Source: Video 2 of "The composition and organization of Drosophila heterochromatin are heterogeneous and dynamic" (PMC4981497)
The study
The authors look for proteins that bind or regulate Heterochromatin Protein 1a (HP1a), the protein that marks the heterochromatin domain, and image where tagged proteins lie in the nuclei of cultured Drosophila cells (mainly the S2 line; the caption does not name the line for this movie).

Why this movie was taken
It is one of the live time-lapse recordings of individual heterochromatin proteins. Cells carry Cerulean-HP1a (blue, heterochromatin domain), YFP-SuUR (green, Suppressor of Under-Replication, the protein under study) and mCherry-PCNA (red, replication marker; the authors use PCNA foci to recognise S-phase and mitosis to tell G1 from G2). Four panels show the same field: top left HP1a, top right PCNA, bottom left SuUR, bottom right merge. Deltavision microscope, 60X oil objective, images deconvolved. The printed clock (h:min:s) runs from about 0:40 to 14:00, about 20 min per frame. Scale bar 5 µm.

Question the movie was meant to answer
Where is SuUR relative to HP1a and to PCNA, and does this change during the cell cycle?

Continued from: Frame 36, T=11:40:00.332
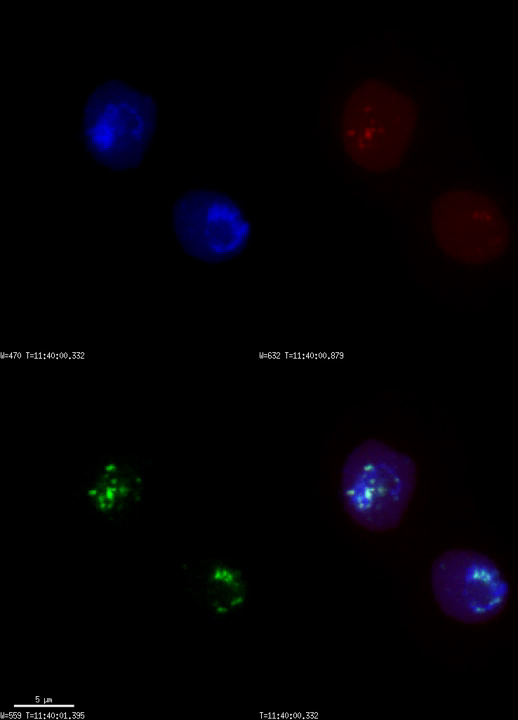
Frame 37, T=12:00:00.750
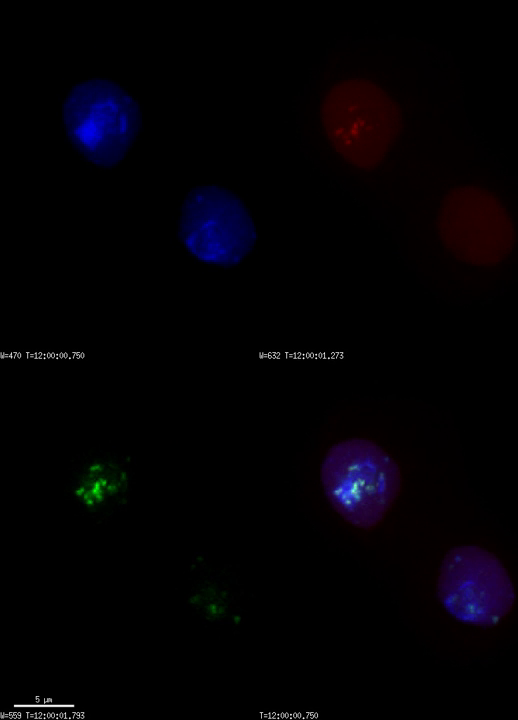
The lower daughter has probably finished S-phase and entered G2, about nine hours after its PCNA foci became clear. Its last PCNA row is gone, leaving smooth nuclear PCNA, as expected when the final forks unload the clamp into a soluble pool. SuUR nevertheless keeps foci and faint patches within the HP1a domain and on two small HP1a spots near the nuclear edge. SuUR on HP1a chromatin without visible forks is also what the mother showed in G2 at 0:00-0:20, although hers was brighter and covered the domain more evenly.

SuUR is much weaker than at 11:40, with total signal down by about two-thirds, so part of it may leave with the forks. However, HP1a in the domain has dimmed too, by about a third, and the domain now lies on another side of the nucleus, so rotation or focus could explain some of the loss and hide faint PCNA foci.

The upper daughter still replicates dense heterochromatin: its PCNA cluster has loosened into several smaller foci, nearly all SuUR-rich. SuUR on its HP1a loop again lacks clear PCNA.

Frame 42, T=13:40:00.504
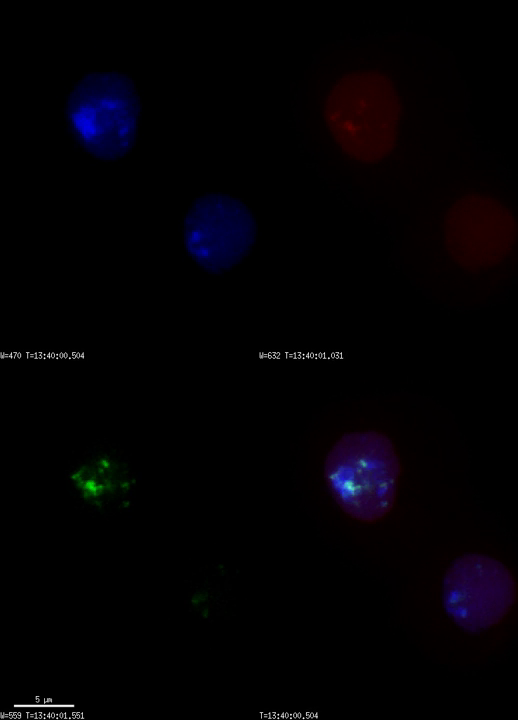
The lower daughter is very probably in G2: its PCNA has stayed smooth for 100 minutes while its heterochromatin rotated through several views, so the absence of foci at 12:00 was not just a matter of focus. SuUR's bright late-S foci have been replaced by a dim, uneven coat over HP1a chromatin with a few weak foci, broadly like the mother's G2 pattern. At 12:20, and again at 13:00-13:20 with the HP1a ring clearly in view, SuUR relative to HP1a is about a third to a half below its 11:40 level, while its sister's SuUR stays bright under the same illumination. Part of the SuUR pool has therefore probably left as replication ended, while the rest stays bound without forks. The further loss at 13:40 is less certain, because HP1a also shrinks to two patches. While the ring faced us, PCNA was dimmer over its HP1a-poor centre, as in the mother at 0:00 and as expected if a nucleolus excludes it.

The upper daughter is finishing more slowly. Its PCNA has dwindled to one brighter, SuUR-rich site and a few faint foci in dense heterochromatin, while SuUR foci on HP1a across the nucleus lack clear PCNA, repeating its sister's sequence.

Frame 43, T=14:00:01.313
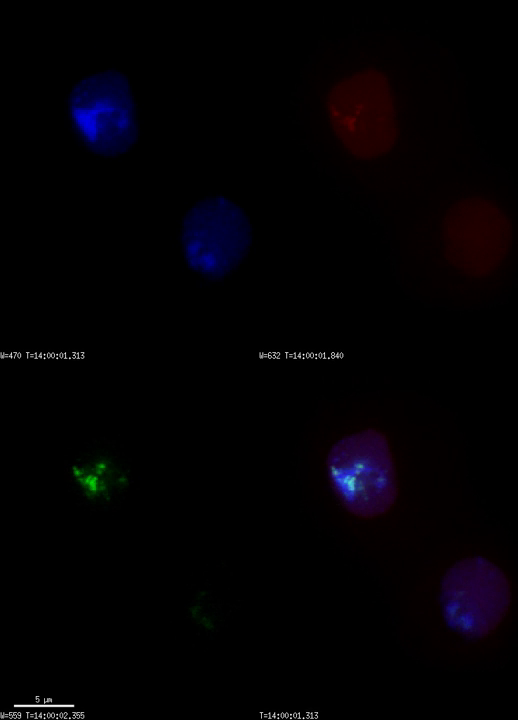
The upper daughter is still finishing late S-phase, while its sister stays in G2 about two hours after its last PCNA foci vanished. In the upper nucleus, a short branching row of PCNA foci shows within dense HP1a, no brighter overall than the site at 13:40 but more clearly laid out, so rotation or focus probably hid some foci in the previous view. SuUR overlaps much of this row, while weaker SuUR foci on HP1a farther across the nucleus still lack clear PCNA.

In the lower daughter, HP1a widens from two patches into a curved cluster, probably as the domain turns, but remains much dimmer than at 13:20. SuUR follows it as a faint arc. With HP1a still low, this frame cannot separate further SuUR loss from a poor view; the clear views at 13:00-13:20 remain the better evidence for partial loss. PCNA stays smooth and nuclear, so this cell shows no sign of the barrier leak that marked the mother's mitotic entry.

Across this one cycle, SuUR sits on HP1a chromatin in G1 and G2, joins many but not all forks in S-phase, and disperses in mitosis.

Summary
Heterochromatin keeps its HP1a domain through interphase, while SuUR redistributes within and beyond it as replication proceeds. At 0:00-0:20 the mother, in G2 judging by the division that follows, carries SuUR over most of its HP1a domain without PCNA foci. By 0:40 it is entering mitosis: HP1a disperses, SuUR is mostly gone and PCNA leaks into the cytoplasm; by 1:00 SuUR is near background. At 1:20 two daughter nuclei have reloaded both proteins, and by 1:40 PCNA is back in their nuclei. In G1, SuUR forms beads on HP1a chromatin.

From about 2:40, clearly by 3:00, scattered PCNA foci mark early S-phase, and some SuUR joins them outside heterochromatin. Forks then concentrate in the HP1a domain, starting about 4:40 and strongly by 5:20 in the lower daughter, 20-30 minutes later in the upper. SuUR brightens on many of these late forks, while HP1a stays enriched around them. PCNA then fades faster than SuUR. The lower daughter loses its PCNA foci by 12:00 and probably enters G2 with a dimmer coat of SuUR on HP1a. The upper daughter is still replicating at 14:00.

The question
The movie answers this mostly clearly for localisation, but only partly for mechanism and generality. SuUR occupies the HP1a domain without PCNA foci in G2 (mother at 0:00-0:20, lower daughter from 12:00) and, in subregions, in G1 (1:40). In early S-phase (3:20), some SuUR lies outside HP1a, mostly on PCNA foci. In late S-phase (6:00-11:20), SuUR concentrates where HP1a and PCNA overlap, although some PCNA foci lack it. It disperses in mitosis (0:40-1:00). So its location does change with the cycle. This fits two binding modes proposed from other work, constant on heterochromatin and dynamic at forks (PMC6185109). The evidence is one mother and two daughters, the upper never seen in G2, and overlap at this resolution does not prove fork binding.

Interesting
1. Both daughters show a PCNA cluster with little SuUR inside the heterochromatin domain, at a local dip in HP1a (lower about 7:00-7:40, upper about 7:40-8:40). One region, possibly rDNA or one repeat block, may replicate with little SuUR. The observation is fairly sure, the identity a guess. Test with a nucleolar marker, and with rDNA and satellite FISH plus EdU.

2. As the lower daughter's last forks finish, its SuUR peaks drop by about 60% and SuUR relative to HP1a by a third to a half in clear views, while its sister stays bright. What remains resembles the mother's G2 coat. A fork-bound pool may be released or degraded, leaving the heterochromatin-bound pool. Loss from foci is likely, the cause unknown. Test with whole-nucleus 3D quantification, FRAP and proteasome inhibition.

3. Heterochromatin replication takes about seven of the lower daughter's nine S-phase hours, and the upper, which reached this stage only 20-30 minutes later, is unfinished two hours after its sister. Extra YFP-SuUR might slow forks, since overexpressed SuUR strongly inhibits forks in other Drosophila cells (PMC6185109), but light stress or normal variation could explain this. Confidence is low. Compare S-phase length with SuUR depleted, at endogenous levels and overexpressed, at low light dose.

